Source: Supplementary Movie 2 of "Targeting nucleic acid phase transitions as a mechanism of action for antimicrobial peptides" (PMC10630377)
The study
The authors ask whether antimicrobial peptides that bind nucleic acids alter the phase behaviour of those nucleic acids. They test three peptides (P113, Os-C and Buforin-2) with RNA in vitro, in cell-free extracts and in E. coli.

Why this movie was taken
It is part of the basic in vitro description of the peptide-RNA mixtures; each peptide has one such movie. There are no cells. Os-C peptide is mixed with poly(A) RNA, an RNA without secondary structure, in a PEG-silane-coated well. Green is FITC-labelled Os-C (about 1 labelled to 19 unlabelled peptides); the RNA is not shown in a separate colour. The green bodies are peptide-RNA condensates. Similar samples in the paper contained 5% PEG, 150 mM KCl and 1 mM MgCl2 at pH 7.3; the exact concentrations for this movie are not stated. Single panel, fluorescence, probably confocal. The printed clock runs from 0 to 2780 s, about 10 s per distinct frame. Scale bar 10 µm.

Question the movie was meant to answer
How do the Os-C-poly(A) condensates behave over time, alone and relative to their neighbours, and what does this indicate about their material state?

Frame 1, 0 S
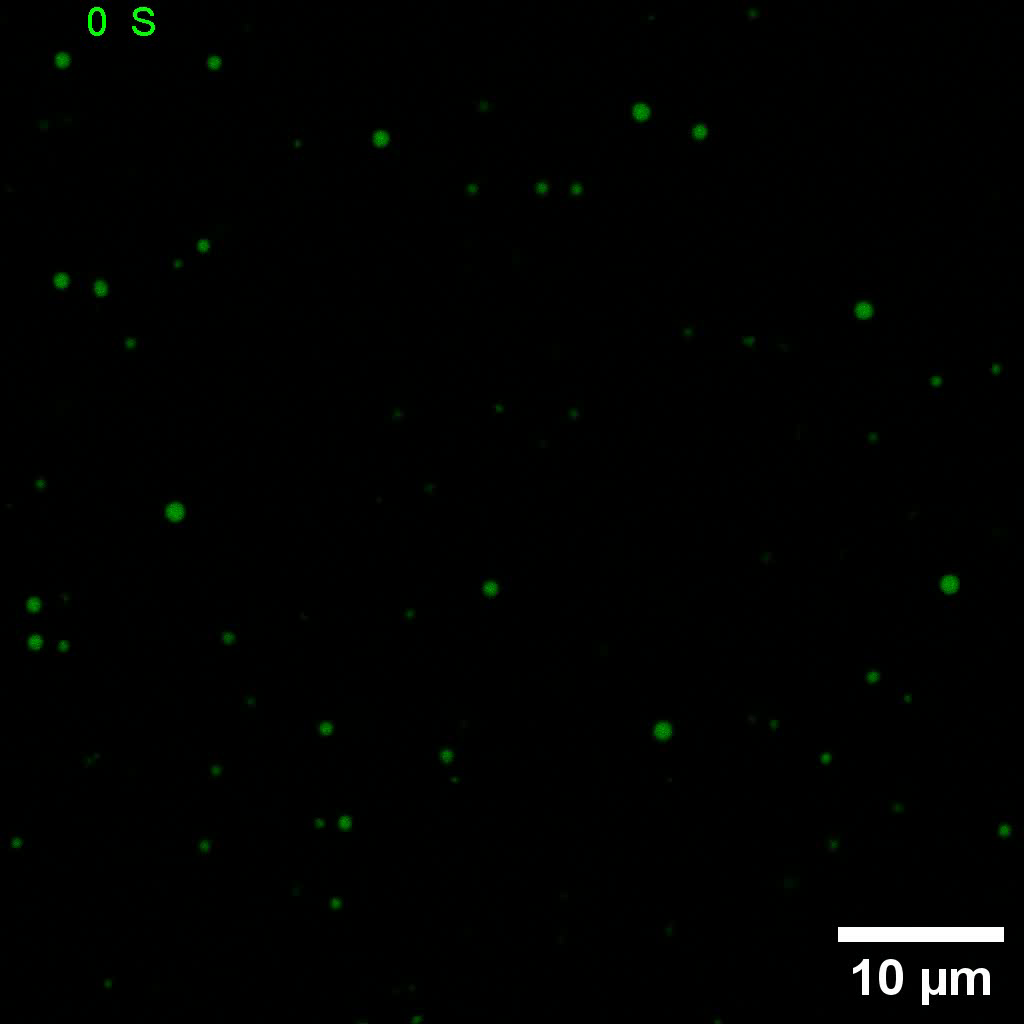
Os-C, a cationic antimicrobial peptide derived from a tick defensin, has already condensed with poly(A) RNA into many separate bodies. The lysine-rich peptide probably bridges the phosphate backbones of several RNA chains, and release of counterions would favour a dense peptide-RNA phase over a dilute one; PEG, if present as in similar samples, would add crowding. Because poly(A) lacks secondary structure, RNA-RNA base pairing should contribute little to the network, which makes charge and peptide contacts the likely glue.

FITC-Os-C is concentrated in bodies up to about 1.2 µm across, while the surrounding solution is almost dark, so labelled peptide partitions strongly into the condensates. The RNA inside is inferred, since it carries no label here. The larger bodies are round and fairly evenly filled, as expected if surface tension shaped them. Many are smaller and dimmer, either young condensates or ones partly out of the focal plane. Most stand apart, so the population looks dispersed and early in coarsening.

Roundness alone does not prove a liquid. The test is what happens next: liquid droplets should merge and relax to spheres, whereas gel-like or solid ones should stick and keep their outlines, and Ostwald ripening would shrink small bodies without contact.

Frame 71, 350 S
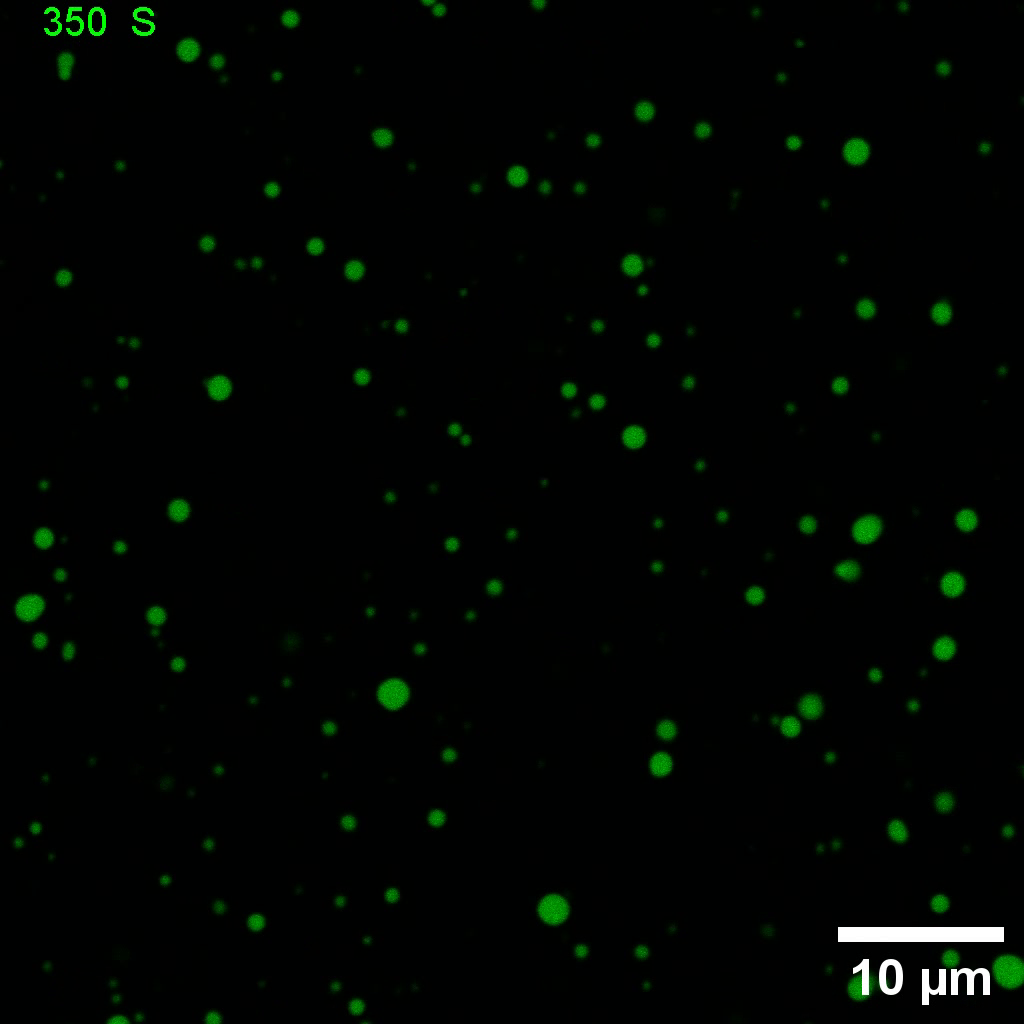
The Os-C-poly(A) condensates are accumulating at the well surface and, where they touch, merging slowly like viscous liquid droplets. Several newcomers first appear blurred and then sharpen in place, which points to dense bodies settling from the solution above. The count in focus roughly triples, while most bodies already present keep their positions and nearly their size, so arrival, more than local growth, explains the crowding and the larger bodies, now up to about 2 µm across.

Contact leads to coalescence: one pair that joined at about 80 s is 2.1 µm long, shortens to 1.9 µm by 205 s as it fattens, and becomes the large sphere left of centre. Another body, built from three small condensates and still lobed at 235 s, is a smooth oval at 350 s; it shortens from about 1.7 to 1.35 µm with no gain in area. Surface tension is evidently pulling material together, but relaxation over a minute or more for bodies this small suggests high viscosity, probably from multivalent peptide-RNA contacts; surface drag may add to it. Many small condensates persist beside larger ones, so Ostwald ripening is not evident yet.

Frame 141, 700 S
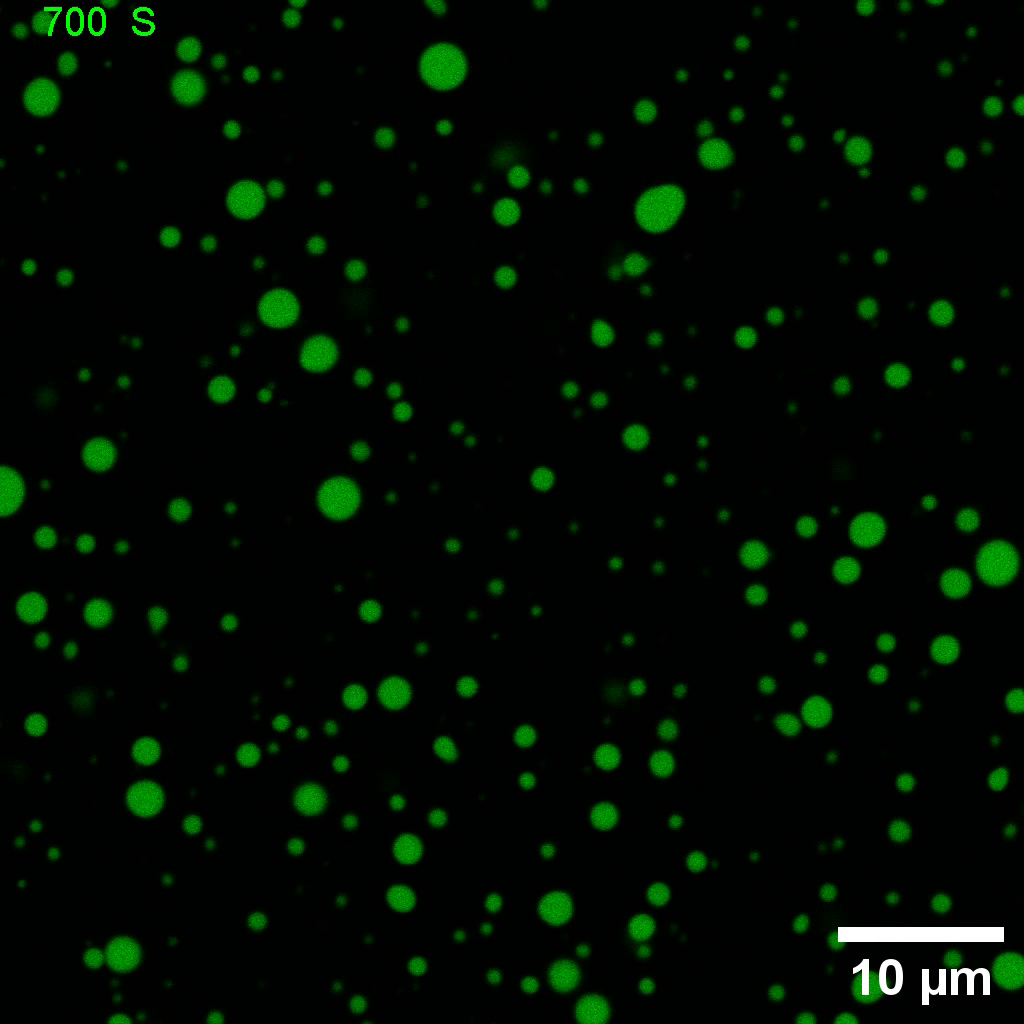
The Os-C-poly(A) condensates are still raining onto the well surface, and the later arrivals are larger, probably because they coalesced in solution on the way down. From about 510-525 s, hazes appear at empty sites and sharpen within about 30-60 s into bodies of 2 µm or more; another is a haze at 585 s and a sharp sphere by 640 s. That is too abrupt for growth in place. Condensates settled by 350 s hardly move and widen by less than a tenth, and close but separate neighbours persist, so contact, mostly brought by newcomers, limits fusion on the surface.

Where contact occurs, the condensates still flow together. The oval body at 350 s is now round, and a large arrival that lands on a small resident around 640 s is nearly round by 700 s. The biggest pair, joined at about 570 s, is egg-shaped by 700 s, but it has not shortened: its length stays at 3.3 µm while its width grows from about 2.0 to 2.5 µm. The arriving partner is probably still sinking and filling the waist, with its far end slowed by high viscosity or held by the surface. Small bodies persist beside large ones, so ripening remains unsupported.

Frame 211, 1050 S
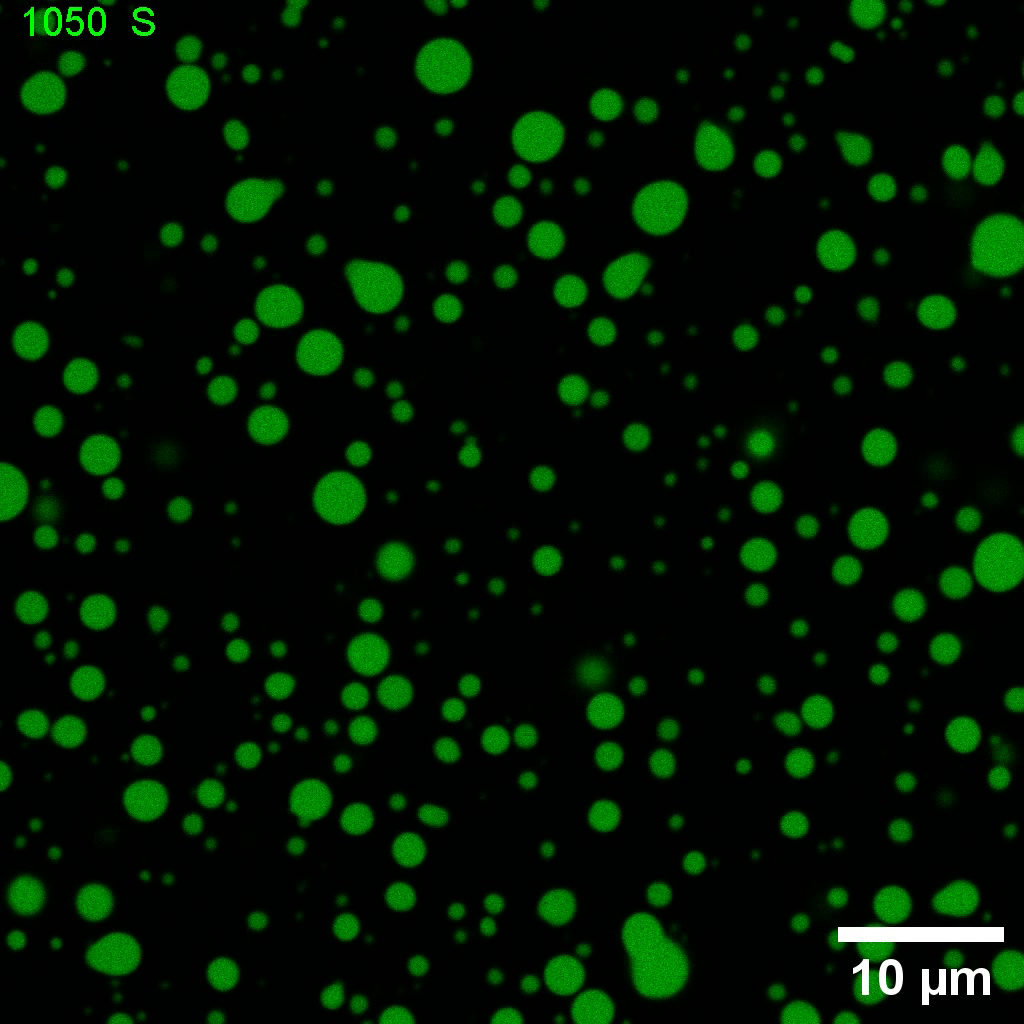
The Os-C-poly(A) condensates are still liquid enough to fuse, and large bodies are now drawing out small neighbours into teardrops. At least one resident has absorbed a small condensate that sat beside it at 700 s. In other teardrops the bulky part is a newcomer that landed beside a small settled body, and the tip marks where that resident sat. Isolated bodies also widen, the big ones most: those above about 2.2 µm gain nearly a fifth in diameter (one from roughly 2.8 to 3.4 µm), while those near 1 µm gain about 5%. Uptake of dissolved peptide should not favour the big ones so strongly, so they are probably flattening onto the surface or catching arrivals from above, though focus drift could add to it.

Sedimentation continues, bringing single bodies of about 3 µm. One that joined a resident at about 920 s makes a pair still two-lobed at 1050 s, with a broad neck and an unchanged length of about 5.4 µm. The earlier egg-shaped body is nearly round, but by widening (2.5 to 3.1 µm), not by shortening. A teardrop begun near 725 s likewise stays 3.1 µm long. Material flows into necks while the ends stay put, which suggests that the surface pins them, in addition to any high viscosity.

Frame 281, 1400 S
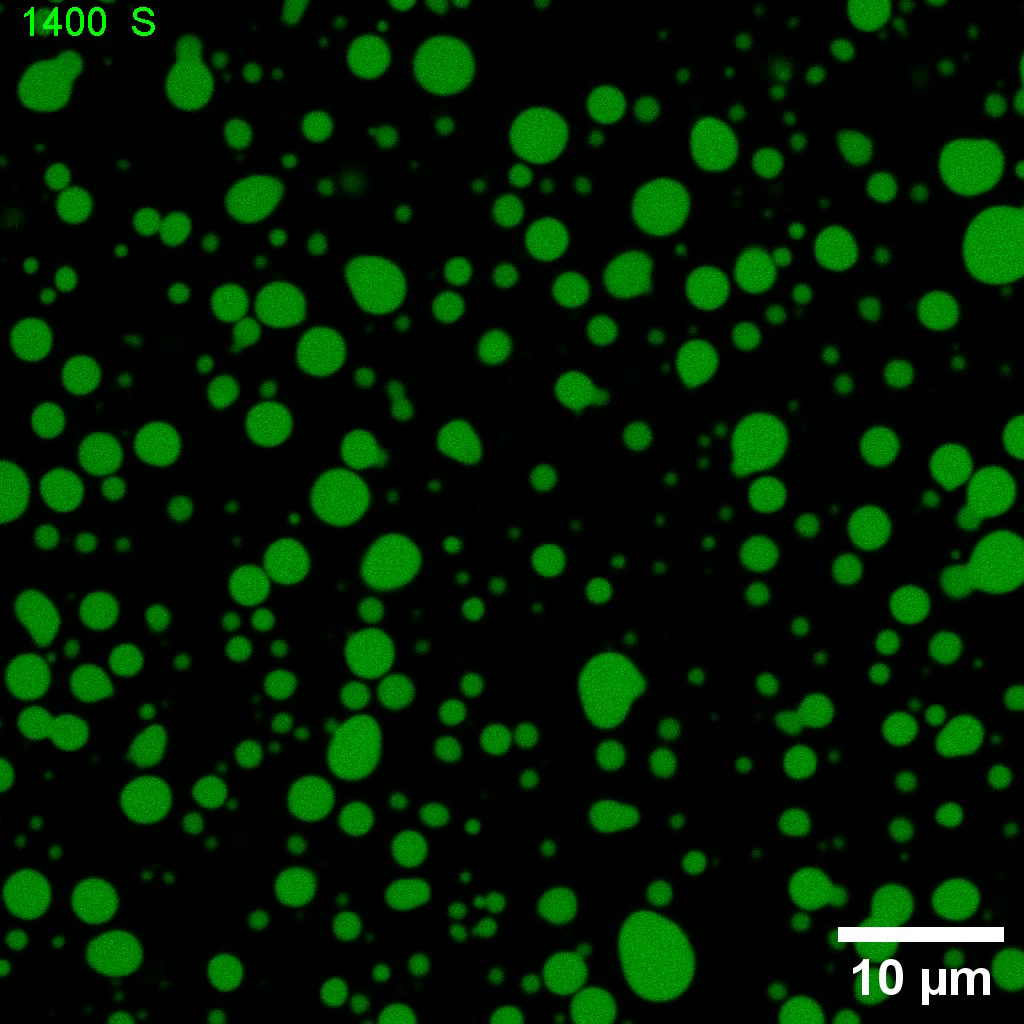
The Os-C-poly(A) condensates still flow together like viscous liquids more than 20 minutes in, and fusion between settled neighbours is becoming common. Two pairs near the upper-left corner come into contact by about 1165-1195 s, have narrow necks by 1225 s and broad ones by 1285 s, yet each shortens by only about 2% by 1400 s. Others sit side by side for minutes with separate outlines, so contact does not guarantee prompt merging; probably a thin solution film must drain, or the bodies must widen slightly. Large residents have widened again, by about a tenth.

Arrivals continue to drive many new mergers. One that landed beside a resident at about 1110 s joined it by 1150 s, took in a small neighbour too, and is now an egg about 4.7 by 3.7 µm. The largest fused pair has also lost its waist, so no complete hardening is evident, but its length has grown slightly, to about 5.7 µm; it fattens rather than retracts. Some much smaller teardrops keep their tips too. Viscosity alone should let small bodies round up faster, which favours surface pinning. Tiny condensates persist beside large ones, so coarsening still needs no ripening.

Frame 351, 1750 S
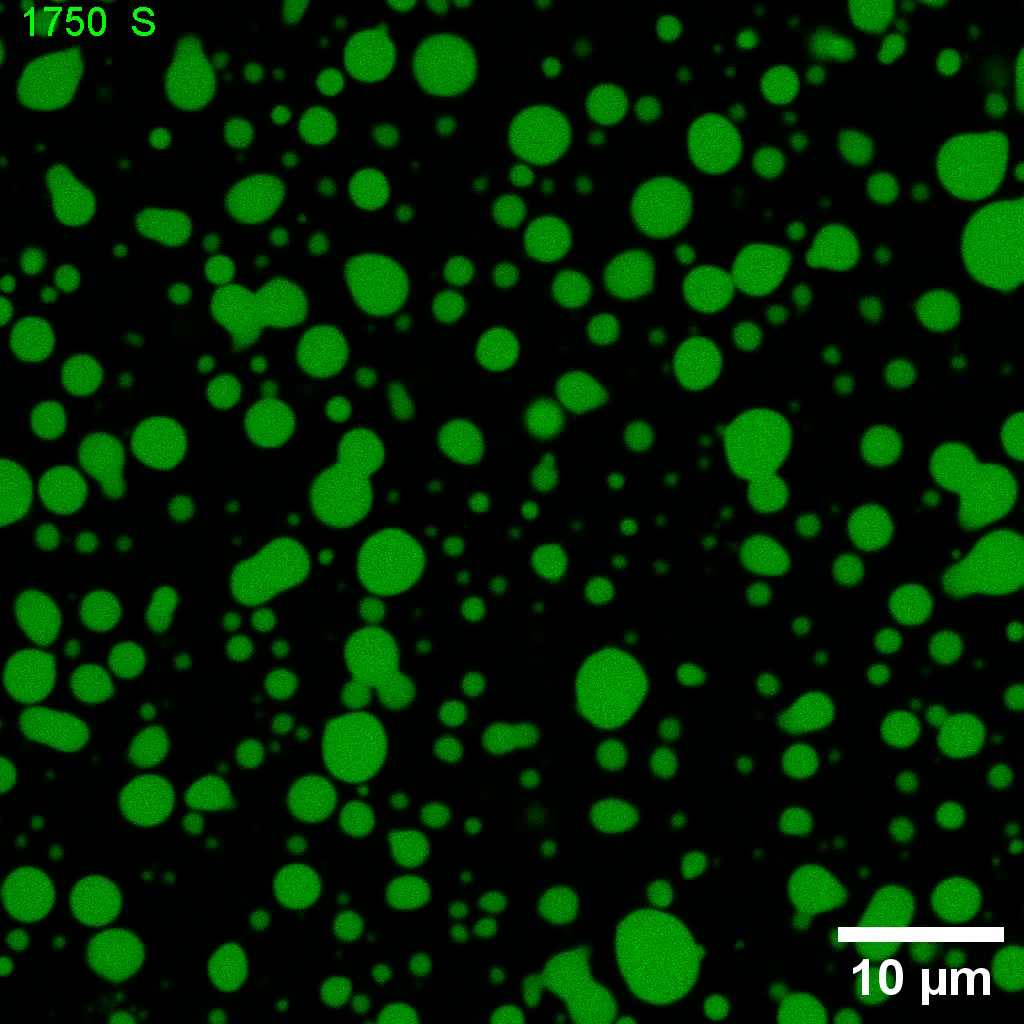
Settled Os-C-poly(A) condensates are now fusing widely with one another, as viscous liquids that probably grip the surface. Left of centre, a touching pair forms a neck by about 1515 s and is a capsule with only a shallow waist by 1750 s. Another pair nearby stays in contact until about 1575 s, then develops a broad neck, and several trios have become lobed bodies. Slight widening of residents, about 4-7% in diameter over this interval, probably closes the last gaps.

The capsules' waists fill while their ends barely retract (the first stays about 5.2 µm long, the second about 6.3 µm), and teardrops keep their tips near where the absorbed neighbours sat. A freely suspended liquid pair should shorten as it rounds, so this strengthens the case for pinning and means that slow rounding cannot be read as viscosity alone. Gradual stiffening could slow retraction too, but necks still widen within minutes, so complete hardening is excluded. The largest bodies approach roundness only by growing wider, not by pulling in their ends.

Blurred newcomers still settle and sharpen, replenishing the small and mid-sized population; ripening remains unnecessary.

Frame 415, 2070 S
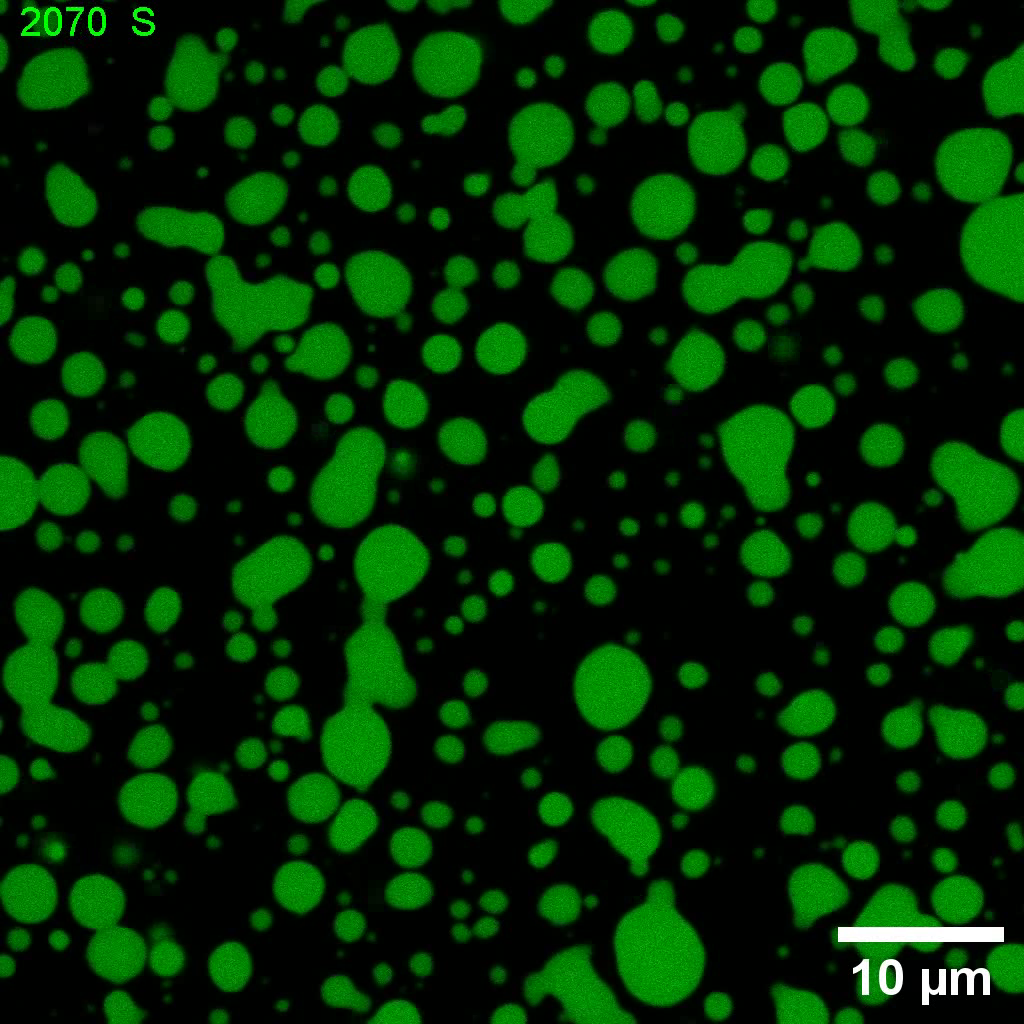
Settled Os-C-poly(A) condensates are now linking into chains and lobed networks, because liquid merging closes gaps faster than the joined bodies can pull themselves round. Left of centre, small condensates bridge two large spheres to a lobed trio, making a continuous column about 16 µm long by 2070 s; three neighbours at the left edge have joined likewise. Some bridges are new arrivals: one blurred at about 1805 s settled between two residents and had joined both by 2070 s.

A touching pair right of centre forms a neck by about 1855 s and becomes a capsule, yet its outer ends barely move. Several teardrops lose their points as their flanks fill out, while the far end stays near its old place. Material therefore still flows within the bodies, with their edges probably held by the surface, which favours pinning over complete hardening. The chains alone do not indicate gelation, although gradual stiffening remains possible.

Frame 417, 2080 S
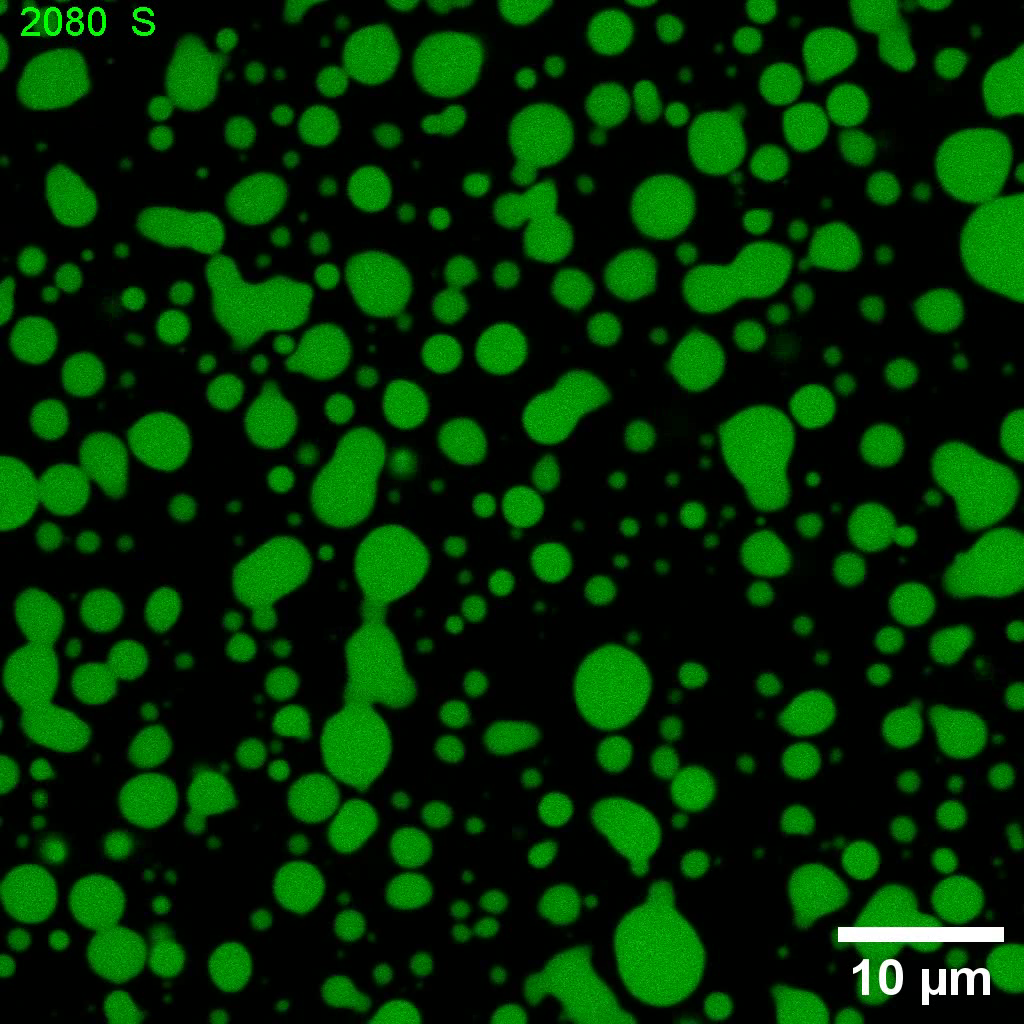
Over these 10 s the settled Os-C-poly(A) condensates hold still while small suspended ones keep arriving, so delivery from solution is much faster than reshaping on the surface. Beside the elongated body left of centre, a condensate of about 1 µm appears blurred by 2075 s where none was in focus at 2070 s. Near the lower-left edge, a faint haze shifts slightly, brightens and sharpens by 2080 s, and two or three other small bodies appear nearby. Not every suspended body lands at once: one haze right of centre fades, probably drifting out of focus, and two others stay blurred in place.

The long column keeps its narrow upper bridge, and touching pairs and teardrops keep their outlines. That does not argue for solidification, because earlier necks took tens of seconds to minutes to widen. The interval is simply too short to separate high viscosity from surface pinning or gradual stiffening.

